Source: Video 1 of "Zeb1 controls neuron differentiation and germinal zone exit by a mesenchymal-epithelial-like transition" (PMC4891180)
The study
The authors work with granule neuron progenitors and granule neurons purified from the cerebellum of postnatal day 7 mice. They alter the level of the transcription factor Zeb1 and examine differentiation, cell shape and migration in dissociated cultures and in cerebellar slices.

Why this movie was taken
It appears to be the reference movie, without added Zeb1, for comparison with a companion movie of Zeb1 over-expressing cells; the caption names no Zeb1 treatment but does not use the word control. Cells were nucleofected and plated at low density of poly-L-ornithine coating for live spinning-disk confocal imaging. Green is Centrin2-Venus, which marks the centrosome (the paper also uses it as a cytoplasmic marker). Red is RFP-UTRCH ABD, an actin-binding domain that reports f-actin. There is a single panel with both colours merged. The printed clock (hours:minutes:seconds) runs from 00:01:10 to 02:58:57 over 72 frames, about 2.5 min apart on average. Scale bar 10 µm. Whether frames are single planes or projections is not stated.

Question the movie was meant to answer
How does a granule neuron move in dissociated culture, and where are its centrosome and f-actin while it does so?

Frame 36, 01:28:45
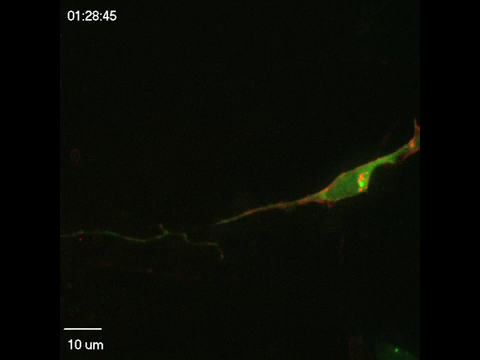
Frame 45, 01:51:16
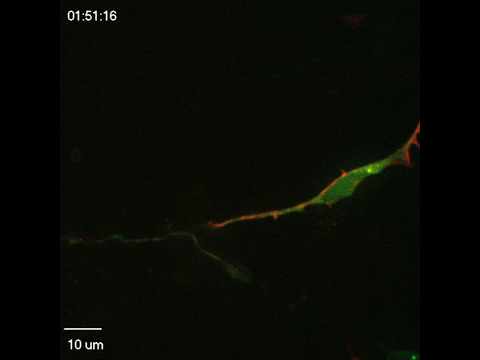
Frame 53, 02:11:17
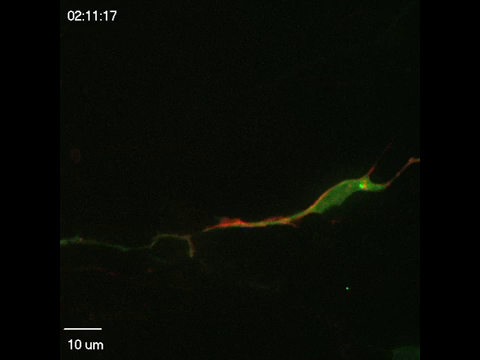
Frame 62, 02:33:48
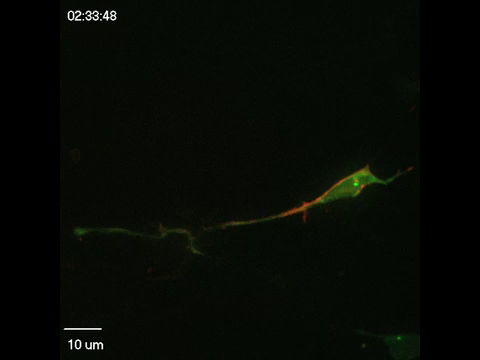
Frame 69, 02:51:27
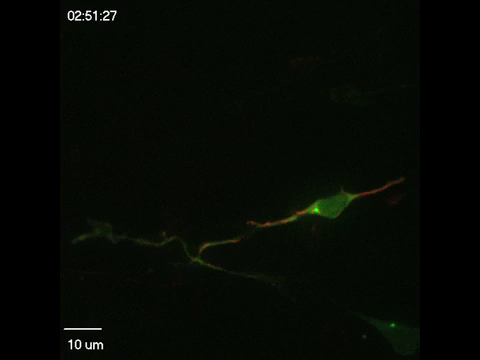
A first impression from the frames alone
A shed piece of trailing process, with no soma in view, stays motile and has growth-cone-like structures at both ends. The trailing process loses its visible link to the cell at about 01:26. The distal piece then grows a branch that widens into a growth-cone-like end by 01:46-01:51. From about 02:16 a spread, fan-like swelling is visible near its other end, still just inside the field at 02:58, and no soma appears there. Trailing remnants are usually expected to be pulled in or to degenerate. This piece keeps changing shape and extending for about 90 min. Severed axons and cell fragments are known to retain local motility for hours, so it is plausible. I infer from continuity before the break that the piece is this neuron's own. A faint membrane bridge, or a thread continuing beyond the fan to another cell, is not excluded.

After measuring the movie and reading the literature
Neuron's rear process branches; break not shown
Behind one migrating mouse cerebellar neuron the far part of its rear process keeps growing and reshaping for about 90 minutes, but whether it was ever cut loose is not shown, because the small gap to the cell closes again repeatedly and similar gaps appear where the process was still thought to be whole.

The first reader saw a migrating granule neuron's trailing process lose its link to the cell at 01:26 and live on as a shed, motile piece with growth cones at both ends. The motility is real. The shedding is undecided, and I think less likely than a hidden link. This is one process in one cell.

The distal part is active. Its branch lengthens by about 13 um in 22 minutes and ends in a splayed cone at frames 42-45. At the other end a fan spreads at frames 65-72. That end lies free inside the field at frames 62 and 70-72, so a second cell to the left is unlikely.

The tests that would settle the break, fluorescence exchange and a z-stack, cannot be run here. What can be measured is mixed. Against a hidden link, no strand is detected in 8 of the first 10 frames after the gap opens, and a straight-line test finds signal in all 13 control gaps but in only 17 of 30 later ones. The process also rejoins at a shifted point, and the actin share of the distal part falls before it recovers.

For a hidden link, the two parts are joined again in 8 of 38 frames from frame 35 on. The strand test also fails in 5 of 15 earlier frames when everyone would call the process whole, so missing signal is weak evidence. Overall the link or a strand is found in 21 of 38 later frames against 10 of 15 earlier ones. The branch itself fades from 17.9 sd to 1.3-3.3 sd, close to background, and comes back at about 20 sd. In Video 5 a focus slip makes intact neurites look cut at frames 33 and 36, and they are whole one frame later. A spike already marks the anchor before the gap.

I put a continuous, anchored trailing process at about 65%, a real break with renewed contact at about 25%, and another neuron's neurite at about 8%. Focus or thinness as the cause of the gap is inferred, not seen. Four sister movies, sampled by eye, show no shed process, but none is a fair repeat.

The passages read and the two figures opened do not mention the event. The nearest paper opened is PMC2864402: sensory axons cut from their cell bodies rebuild growth cones. Only spontaneous loss during migration would be new, and this film does not establish it. A z-stack with bleaching across the junction would.

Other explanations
1. True break at 01:26, then renewed contact or fusion, about 25%. For: 8 of the first 10 frames without a strand, changed junction, actin drop. Against: 8 of 38 later frames joined, a control that fails in 5 of 15, no beading or decay over about 90 min (short for decay). 2. Another neuron's neurite alongside, about 8%. For: runs off the left edge until about frame 61; the right branch passes out of focus, so a link there is not excluded. Against: continuous with the soma in frames 20 and 28 above 6 sd, left end free at 62 and 70-72. 3. Focus drift of the whole field, about 2%. Against: fixed debris stays at the same pixel in 12 of 14 sampled frames, within one pixel in a 13th; frame 24 picked another spot. It dims late.

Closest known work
Nearest opened: PMC2864402, a review reporting that cultured DRG axons disconnected from their cell bodies re-form growth cones about as well as attached ones. Same: processes without a soma make growth cones. Differs: deliberate cutting, sensory axons. Left as new: only spontaneous loss during migration, which is not shown here. PMC4289176 (opened): granule neurons with the same actin probe; the soma slides past adhesions that end in the trailing process; no shedding in the passages returned. PMC5331215 (opened): granule neurons can change direction; trailing process used as reference. PMC3062553 (abstract only): adhesion release in migrating neurons. PMC10924819 (abstract only): growth cone on the leading process.

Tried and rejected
Whole-path connectivity failed away from the junction. Rotated straight lines lacked usable controls in many frames, so a curved-path test with displaced controls was run; its controls can catch bright halos, giving high nulls for long gaps, so it is weak there. Checks returned nothing and were rerun as 15 and 39-40. Red/green recovery and total green were rejected as exchange tests (focus, bleaching, process entering the field; red background falls late). My first statement that the branch went invisible was narrowed to very faint after a check.

